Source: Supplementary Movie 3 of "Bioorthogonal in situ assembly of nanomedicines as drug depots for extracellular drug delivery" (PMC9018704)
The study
The authors make polymer nanoparticles (PEG-b-PLA, about 65 nm) meant to carry anticancer drugs. D-NP carries cysteine masked by an acid-cleavable group; C-NP carries 2-cyanobenzothiazole, which can react with exposed cysteine. S-NP is the control for D-NP: its cysteine is masked by a group that acid does not remove. They test how the mixtures behave in solution, with cells and in tumour-bearing mice.

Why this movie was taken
It is a real-time confocal view of live 4T1 mouse breast cancer cells co-incubated with Cy5-labelled nanoparticles. Two panels, labelled in the frames: S-NP/C-NP (left) and D-NP/C-NP (right), showing different cells. Red is presumably Cy5 (nanoparticles); blue is probably a nuclear dye, but the text available does not name it; grey appears to be transmitted light. The related text refers to acidic conditions; the exact pH for this movie is not given. Each panel prints two clock values, apparently h:mm:ss, running from about 10 s to about 1 h 12 min. No scale bar is seen.

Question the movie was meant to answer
Where are the nanoparticles relative to the cells over time, and does this differ between the two mixtures?

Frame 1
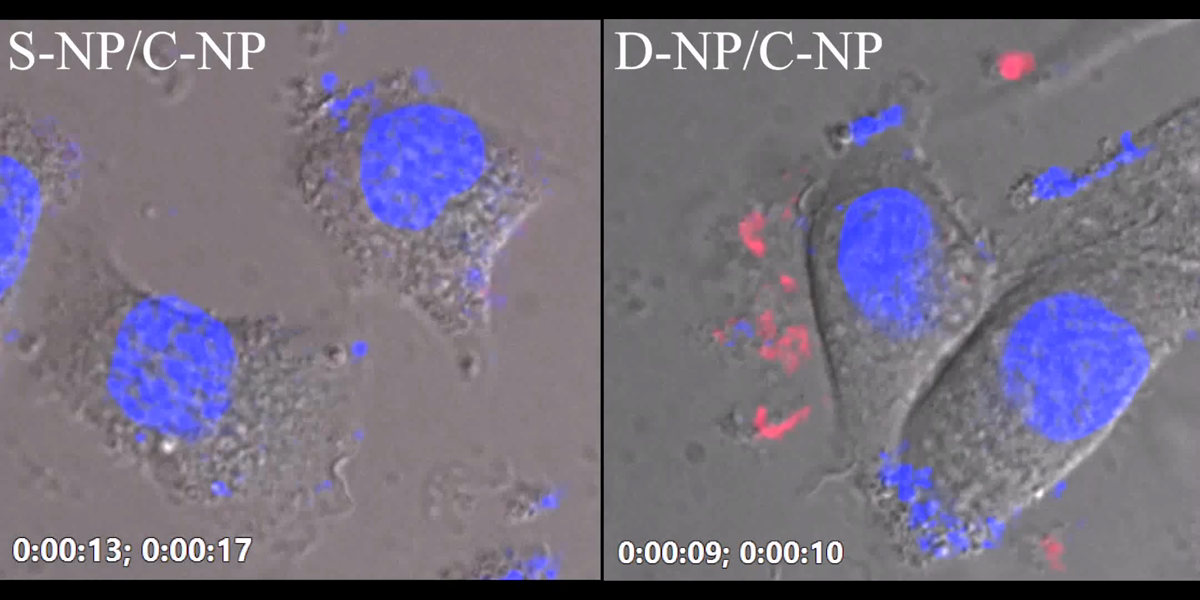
These are live 4T1 breast cancer cells, adherent and spread, which normally internalise particles of about 65 nm by endocytosis, wrapping them in membrane and passing them to endosomes and lysosomes over minutes to hours. The experiment asks whether particle chemistry alters that route. Acid should unmask cysteine on D-NP, letting it condense with the cyanobenzothiazole on C-NP and link particles into clusters; S-NP stays masked, so its mixture should remain dispersed. Clusters much larger than an endocytic vesicle would probably be taken up slowly and held outside.

At the first time point, the D-NP/C-NP cells already have Cy5-rich patches beside them, mostly beyond the cell margin, some a sizeable fraction of a nucleus long. A single particle is below optical resolution, so each patch must contain many. Clustering therefore probably preceded the clock's start, although frames alone cannot distinguish cross-linking from nonspecific aggregation. The S-NP/C-NP cells show only faint Cy5 at one cell's edge, consistent with dispersed particles too dilute to detect. Neither group shows substantial internal Cy5, so uptake has barely registered.

Nuclei are intact in both groups. The presumed nuclear dye also marks granular material at cell edges, possibly DNA-containing debris or dye aggregates, so it is not exclusively nuclear.

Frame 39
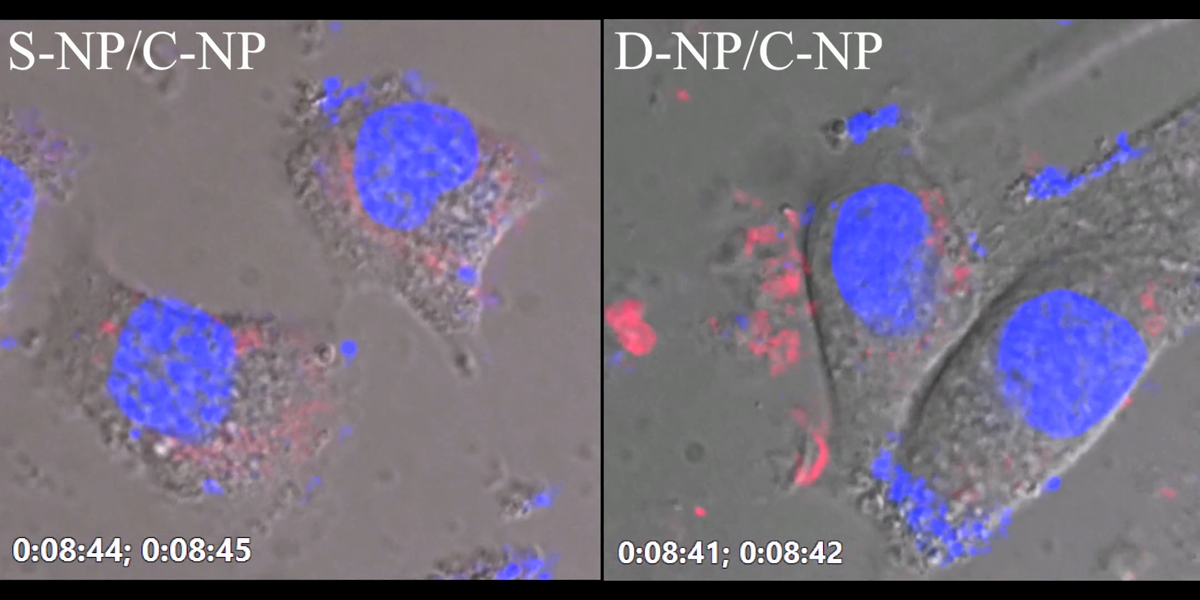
Both groups of cells are now internalising Cy5-labelled particles, but only the D-NP/C-NP cells also accumulate large clusters outside. In the S-NP/C-NP cells, faint cytoplasmic Cy5 appears by about 3 min and strengthens steadily into grains and haze beside the nucleus, sparing the nucleus itself. That timing and pattern fit endocytosis of dispersed particles into vesicles moving inward, though without a membrane or endosome marker some could lie on the cell surface.

The D-NP/C-NP cells also gain small perinuclear spots, so clustering does not block uptake; these are probably unlinked particles or small clusters. The large patches persist, and Cy5 builds up between them and the nearest cell's margin. Central patches barely move, suggesting adhesion to the substrate or a thin lamella, while a hooked cluster swings in against the margin, perhaps pulled by actin-driven protrusions. Another large aggregate drifts in from the medium, showing that clusters also form or travel away from cells.

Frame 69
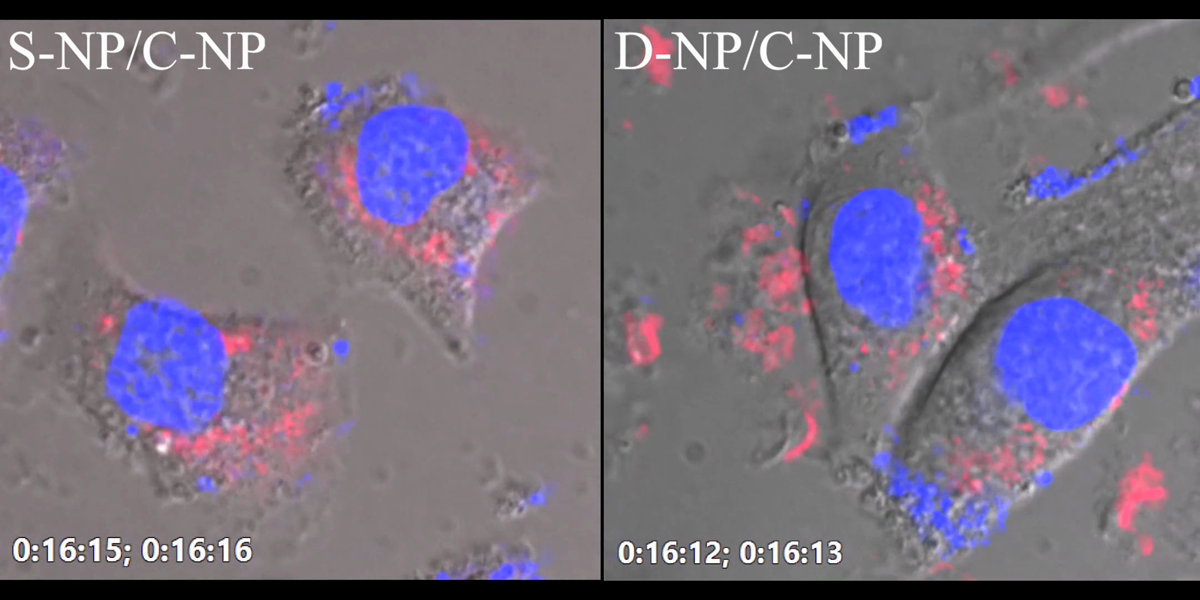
Endocytosis probably continues steadily in both groups, with endosomes gathering cargo near the nucleus. Cy5 grains brighten and multiply at sites already marked at 9 min, while nuclei remain unlabelled. In other cells, dynein carries endosomes inward along microtubules; that could explain these enlarging clusters, although individual vesicles cannot be followed here. The D-NP/C-NP cell with few internal spots earlier now has a dense group between its nucleus and the debris-covered end, so cross-linking has not shut off uptake. Enough small particles or clusters apparently remain to enter.

The main difference is still extracellular. Beside the D-NP/C-NP cells, the lateral patches and hooked cluster stay attached to the cell or substrate, and the patch nearest the margin brightens by about a quarter. Large aggregates also reach the open medium on both sides of these cells, tumble and change outline, then remain near where they arrived, presumably having settled or caught on the substrate. Their arrival shows transport, not necessarily new cross-linking. S-NP/C-NP shows no comparable large aggregates. Both S-NP/C-NP nuclei and the lower D-NP/C-NP nucleus narrow by about an eighth over this interval, so a focal shift or mild contraction common to several cells is possible.

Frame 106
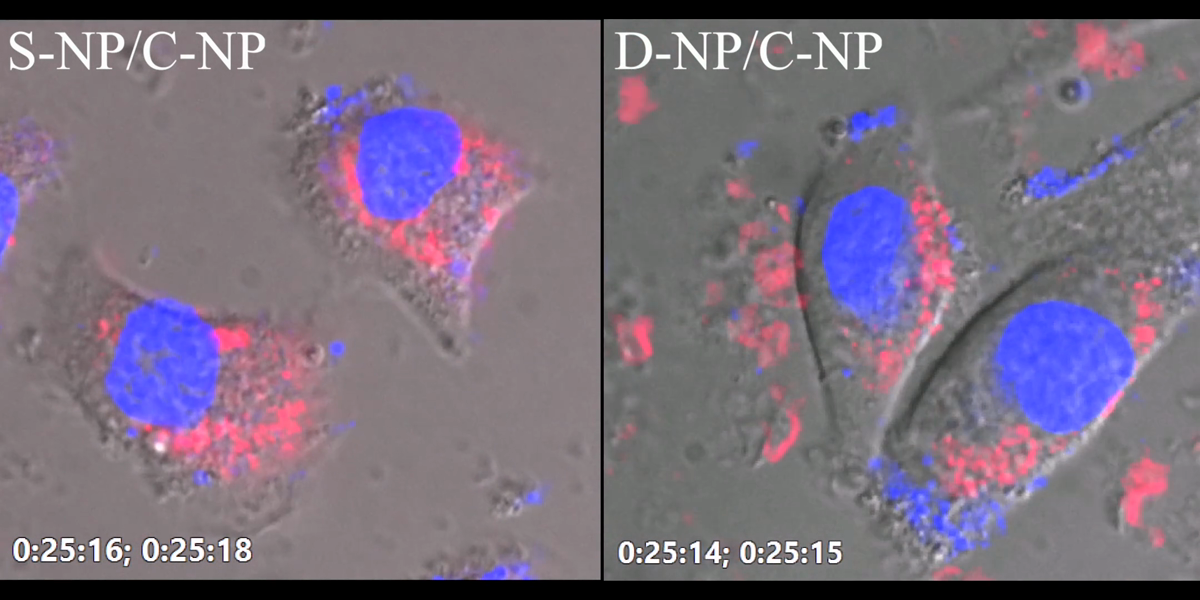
Both groups of cells keep loading Cy5 into compartments they had already established, with no sign yet that uptake is saturating. In S-NP/C-NP cells the perinuclear grains and haze brighten steadily, more than doubling. In D-NP/C-NP cells the spots become denser and coarser beside the upper cell's nucleus and toward the lower cell's debris-covered end. Endosomes probably keep receiving cargo and fusing. Acid in late endosomes could also cross-link D-NP with C-NP inside, but the different cells and focal planes make the coarser texture weak evidence for that.

The attached lateral patches show no obvious loss as internal signal rises, so dispersed particles or small clusters remain the likelier source. A further patch becomes visible beside the upper end of this group from about 20 min. The hooked cluster shifts slightly away from the margin between about 20.5 and 22 min and stays there, weakening my suggestion that protrusions were pulling it in; a loose, flexible tether fits better. From about 21 min, a large aggregate in the medium stays near a thin cell process, perhaps having settled or stuck.

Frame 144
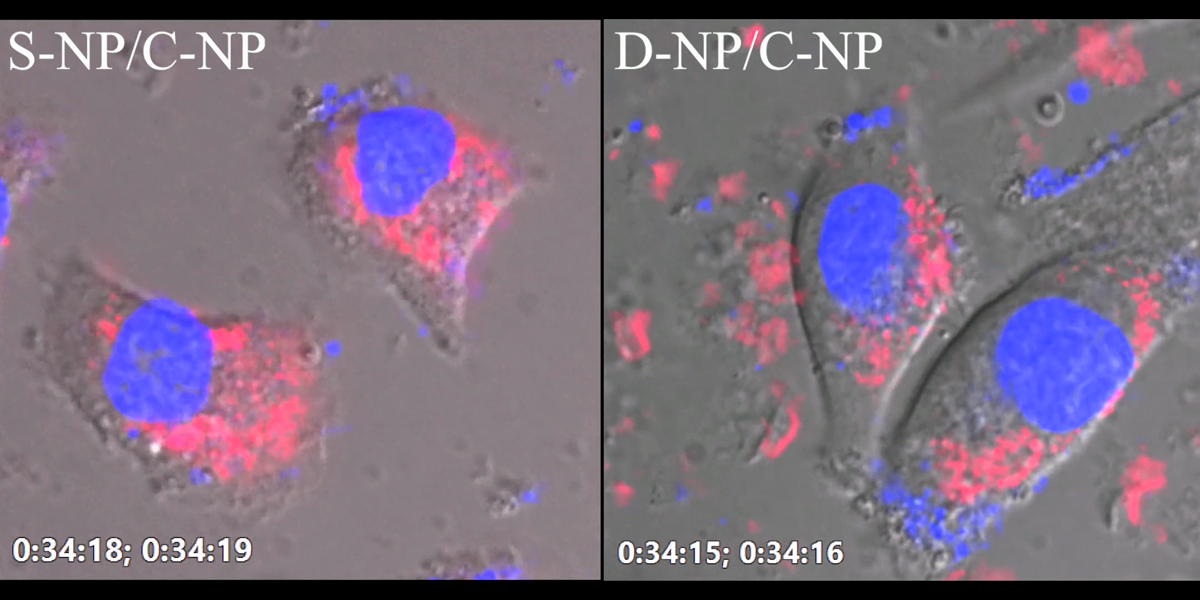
Endocytic loading continues in both S-NP/C-NP cells at a similar relative pace, their perinuclear Cy5 rising by roughly half. In the lower cell the grains thicken into a nearly continuous mass beside and below the nucleus. Vesicles are probably crowding there faster than they recycle or degrade cargo, and they now overlap beyond what this imaging resolves. The D-NP/C-NP cells differ from each other: the lower one gains about as much as the S-NP/C-NP cells, whereas the upper one has begun to level off. Nuclei stay Cy5-free in both groups. No cell rounds up, but both S-NP/C-NP nuclei continue to present smaller profiles, so mild contraction, stress or focus drift cannot be excluded.

Outside the D-NP/C-NP cells, the hooked cluster and central patches keep nearly the same outlines, with no engulfment, but the patch beside their upper end roughly doubles its signal. Deposition from the medium or new cross-linking could both do this. The aggregate near the thin process largely disappears from about 26 to 28 min, then returns with a similar outline, as expected of something tethered that swings out of the focal plane. Other aggregates in the medium also leave and re-enter without visibly joining the attached patches.

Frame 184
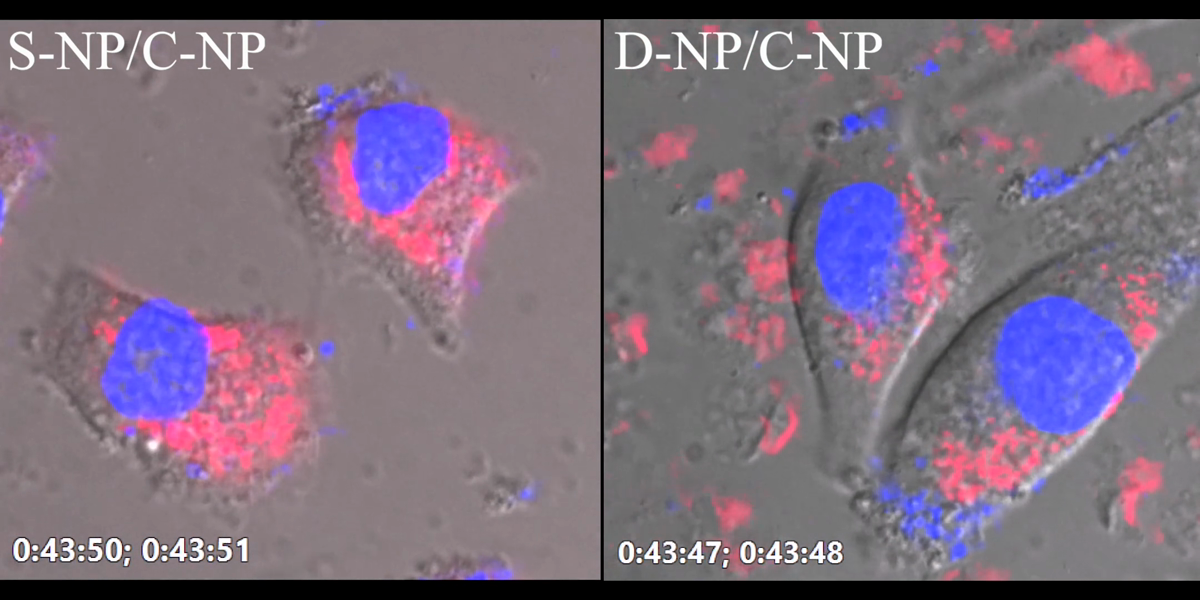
The two groups of cells now diverge: both S-NP/C-NP cells keep loading, while both D-NP/C-NP cells level off. Perinuclear Cy5 rises by roughly a fifth to a quarter in each S-NP/C-NP cell. In the lower one it brightens into a mesh around small unlabelled gaps, probably crowded endosomes and lysosomes packed between organelles that receive no cargo. The D-NP/C-NP compartments shift more than fill. Their early levelling could mean that few particles small enough to enter remain, with recycling, bleaching or focus as alternatives.

The upper D-NP/C-NP cell keeps reshaping a fringe of fine protrusions beside its Cy5-rich cytoplasm, so its actin-driven edge remains active. Such ruffling can support macropinocytosis in other cells, but no cluster is seen being engulfed here.

Outside, aggregates are still gathering. A compact one tumbles between the D-NP/C-NP cells from about 38.5 min; at about 41 min spread, fainter signal replaces it close to an existing weak patch and stays, consistent with settling. The aggregate by the thin process becomes markedly larger near 41 min, by joining with another, unfolding or turning into the plane. Another patch settles in the open space below the hooked cluster. The lateral patches and hooked cluster persist, so extracellular retention has lasted over 40 min.

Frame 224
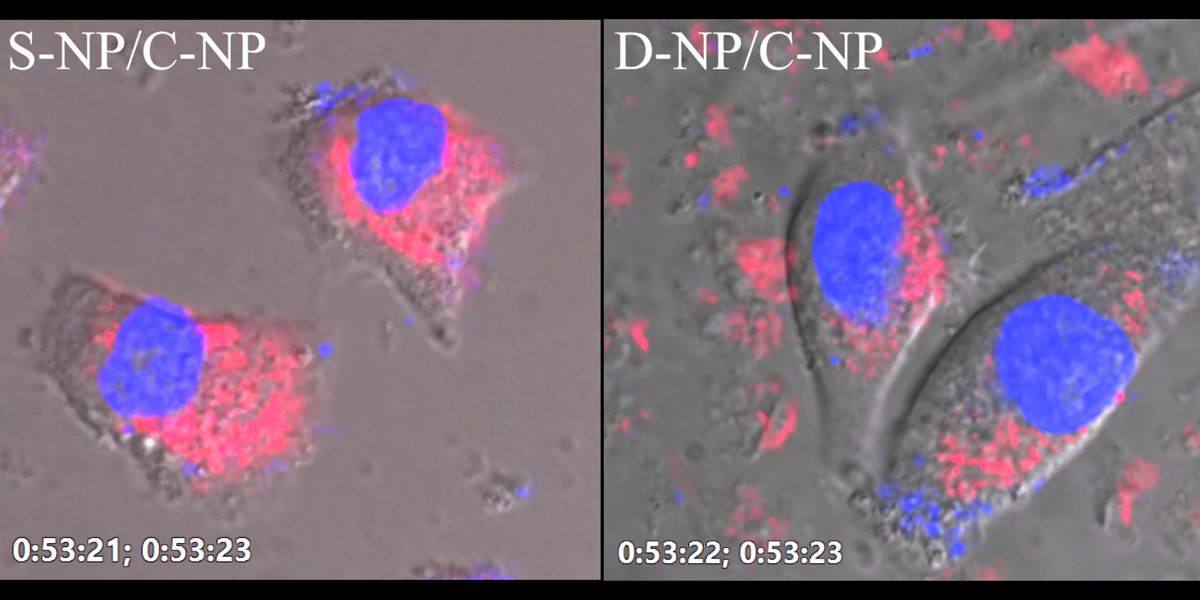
The S-NP/C-NP cells are still gaining internal particles, each by about a sixth to a fifth, so the cargo supply has not run out for them. In the upper cell, Cy5 spreads through the formerly sparse cytoplasm between the nucleus and the far edge. In the lower cell, the gaps in the mesh partly fill. Ongoing endocytosis of dispersed particles, with vesicles crowding together, probably explains both changes.

The D-NP/C-NP cells show no net gain. Compartments in the lower cell line up into coarser, elongated structures from about 50 min, which could reflect endosomes fusing, lining up or turning in the focal plane. Its signal also starts to fall then, and a settled aggregate nearby dims at the same time, so a focal shift probably contributes. Uptake may be limited because cross-linking has locked much of the material into clusters too large to enter, though cell-to-cell variation is an alternative.

Outside these cells, an aggregate from the medium settles near an attached patch from about 47 min, changing outline but remaining separate. Proximity alone therefore does not produce visible merging. The central lateral patch brightens by about a third, while the one below it weakens, and neither is engulfed.

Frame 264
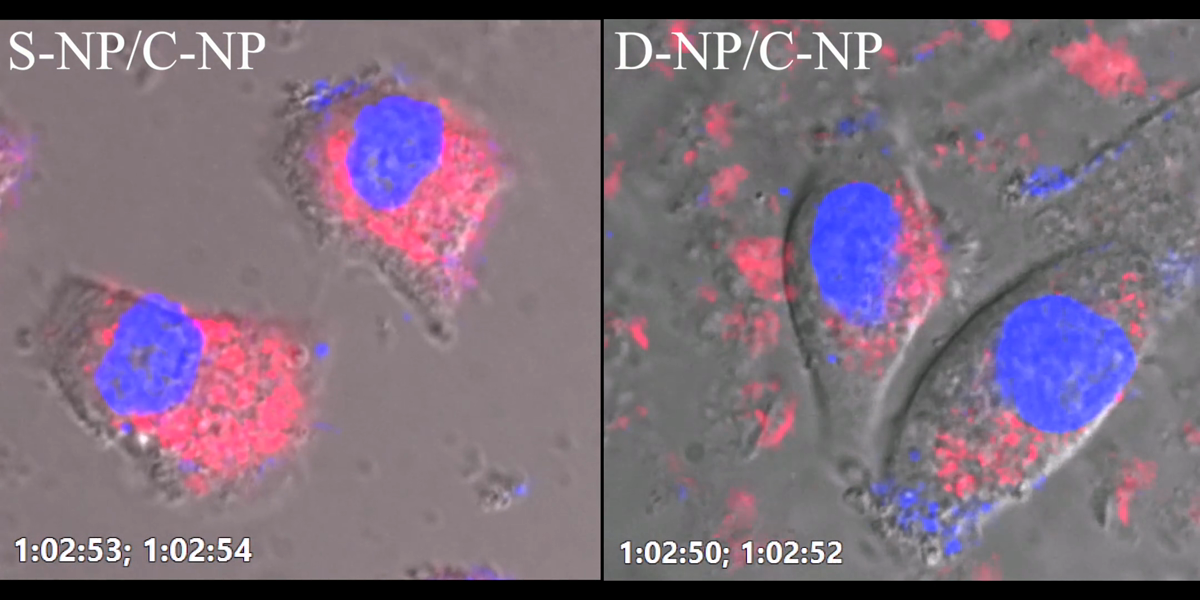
The S-NP/C-NP cells appear to be approaching a plateau: the upper cell stops gaining at about 60 min, while Cy5 still fills small gaps in the lower cell's crowded perinuclear mass. Endocytosis may now be roughly balanced by recycling, or particle supply may be falling, although bleaching or a saturated display could hide further uptake.

The lower D-NP/C-NP cell reorganises its cargo while its visible Cy5 falls by about a fifth. The elongated Cy5 structures seen at 53 min give way, from about 58 min, to rounder, separate spots, probably endosomes or lysosomes moving apart on the cytoskeleton. That favours temporary alignment over the lasting fusion I had raised. The upper cell's fringe of fine protrusions keeps reshaping, so its edge remains active.

Outside, the central lateral patch and hooked cluster remain beside the cell after an hour. The weaker patch in the open space below them alternates between a spread form and a compact one, being spread near 55 and again at 60–62 min, and compact near 57–58 and 63 min. Such reversible changes at one site suggest a flexible aggregate tethered to the substrate and moving through focus, rather than new cross-linking.

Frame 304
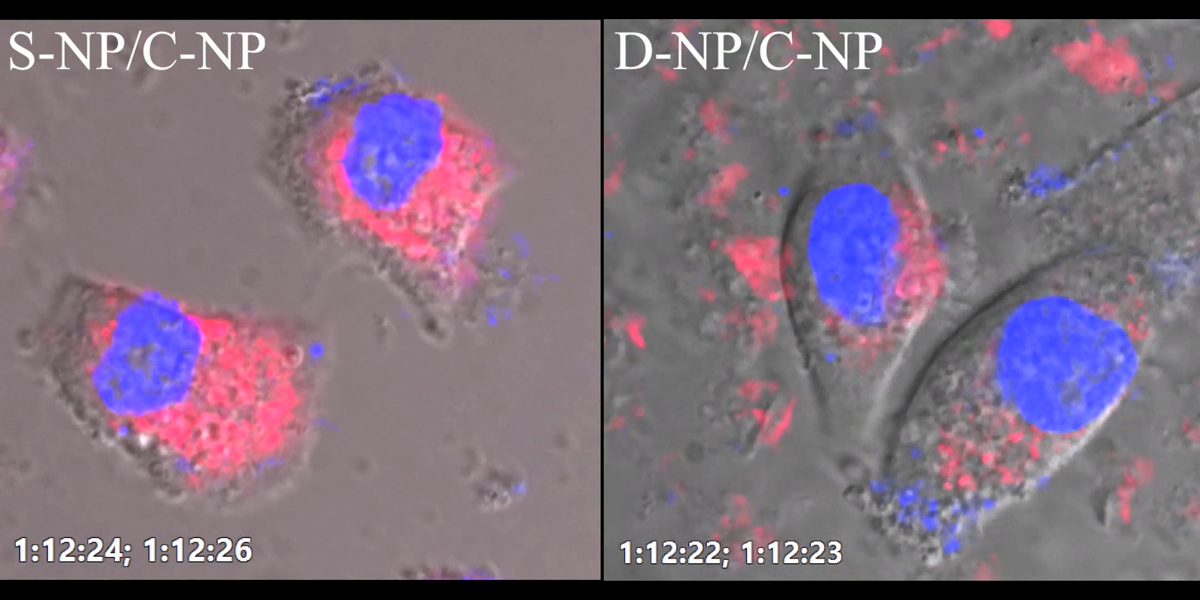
The S-NP/C-NP cells now hold an essentially steady internal load: their crowded perinuclear Cy5 mass barely changes over ten minutes, supporting the plateau suggested earlier. Granular debris, partly labelled by the presumed nuclear dye, drifts up from about 1:08 and lodges beside the upper cell's lower edge. It carries little Cy5, so it is not a nanoparticle cluster.

The lower D-NP/C-NP cell's visible cargo falls by about two fifths as its rounded spots separate, and the upper cell's falls by about a quarter. A settled aggregate beside the lower cell, which exports nothing, dims by a similar fraction. Vesicles leaving the focal plane or a small focus drift are therefore likelier than rapid export. Bleaching may add to this, although the central extracellular patch does not dim.

Outside, the central patch and hooked cluster remain, and the weak patch in the open space below them is still there, again changing between compact and spread forms. After 72 min, both mixtures have entered cells, but only D-NP/C-NP has left large, persistent clusters outside. That fits cross-linking that traps some particles extracellularly, although so few cells cannot establish a difference in uptake.

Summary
4T1 cells normally internalise particles of this size by endocytosis and gather them in vesicles near the nucleus. Acid should unmask D-NP cysteine, allowing it to react with C-NP and link particles into clusters, as this reaction pair does for other particles once a protease exposes the cysteine [PMC4736106]. S-NP should stay masked.

D-NP/C-NP cells already had Cy5 clusters beside them at about 10 s. S-NP/C-NP cells had almost no signal, but grainy cytoplasmic Cy5 appeared by about 3 min, was plain by 16 min, and kept building into a dense perinuclear mass until about 60–66 min, then held steady.

D-NP/C-NP cells also loaded perinuclear spots, but levelled off sooner: from about 25–30 min in the upper cell and 35 min in the lower. Visible signal then fell from about 50 min in the lower cell and 60 min in the upper. Outside, the central patch beside the upper cell roughly doubled between 9 and 72 min, while the patch below it faded. Other aggregates arrived and settled, so the area covered by Cy5 outside these cells more than tripled by 44 min, by arrival, settling or new cross-linking. Nuclei showed no clear Cy5 throughout.

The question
The movie clearly shows a difference in location for the cells filmed, but only partly answers the wider question. S-NP/C-NP ends up almost entirely inside cells, with no comparable large extracellular aggregates at any time. D-NP/C-NP is found in both places: large clusters outside from the first frame to the last, and smaller spots inside from 9 min. At 53 and 72 min, S-NP/C-NP cells look more heavily loaded, mainly because they went on gaining after the D-NP/C-NP cells stopped.

With about two main cells per mixture, one plane and no membrane or endosome marker, reduced uptake is not established. Cross-linking fits the clusters, but these frames do not demonstrate the chemistry or its acid dependence.

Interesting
Both S-NP/C-NP nuclei end with profiles about 25–30% smaller than at the start, most of the change falling between 9 and 34 min, and the upper cell's tail shortens. D-NP/C-NP nuclei end within about 5% of their starting size. This could mean contraction, stress from particle load or light, or focus drift. I am fairly confident of the change, not its cause. Z-stacks, a viability dye and particle-free imaged controls would test it.

The upper D-NP/C-NP cell stores Cy5 mainly on the nuclear side opposite its extracellular patches. Vesicles may converge on a polarised centrosome–lysosome region, whatever their entry site. The asymmetry is clear; the explanation is a guess. Labelled centrosomes and lysosomes, with nocodazole treatment, would test it.

The lower D-NP/C-NP cell's internal Cy5 falls by about half between 53 and 72 min while S-NP/C-NP signal persists. Other cells do excrete 50 nm particles [PMC9824409], but here aggregates settled on the open substrate dim too, so defocus is likelier, with bleaching a possible addition. Low-dose z-stacks with bleaching controls, plus a wash-out chase, would distinguish these.

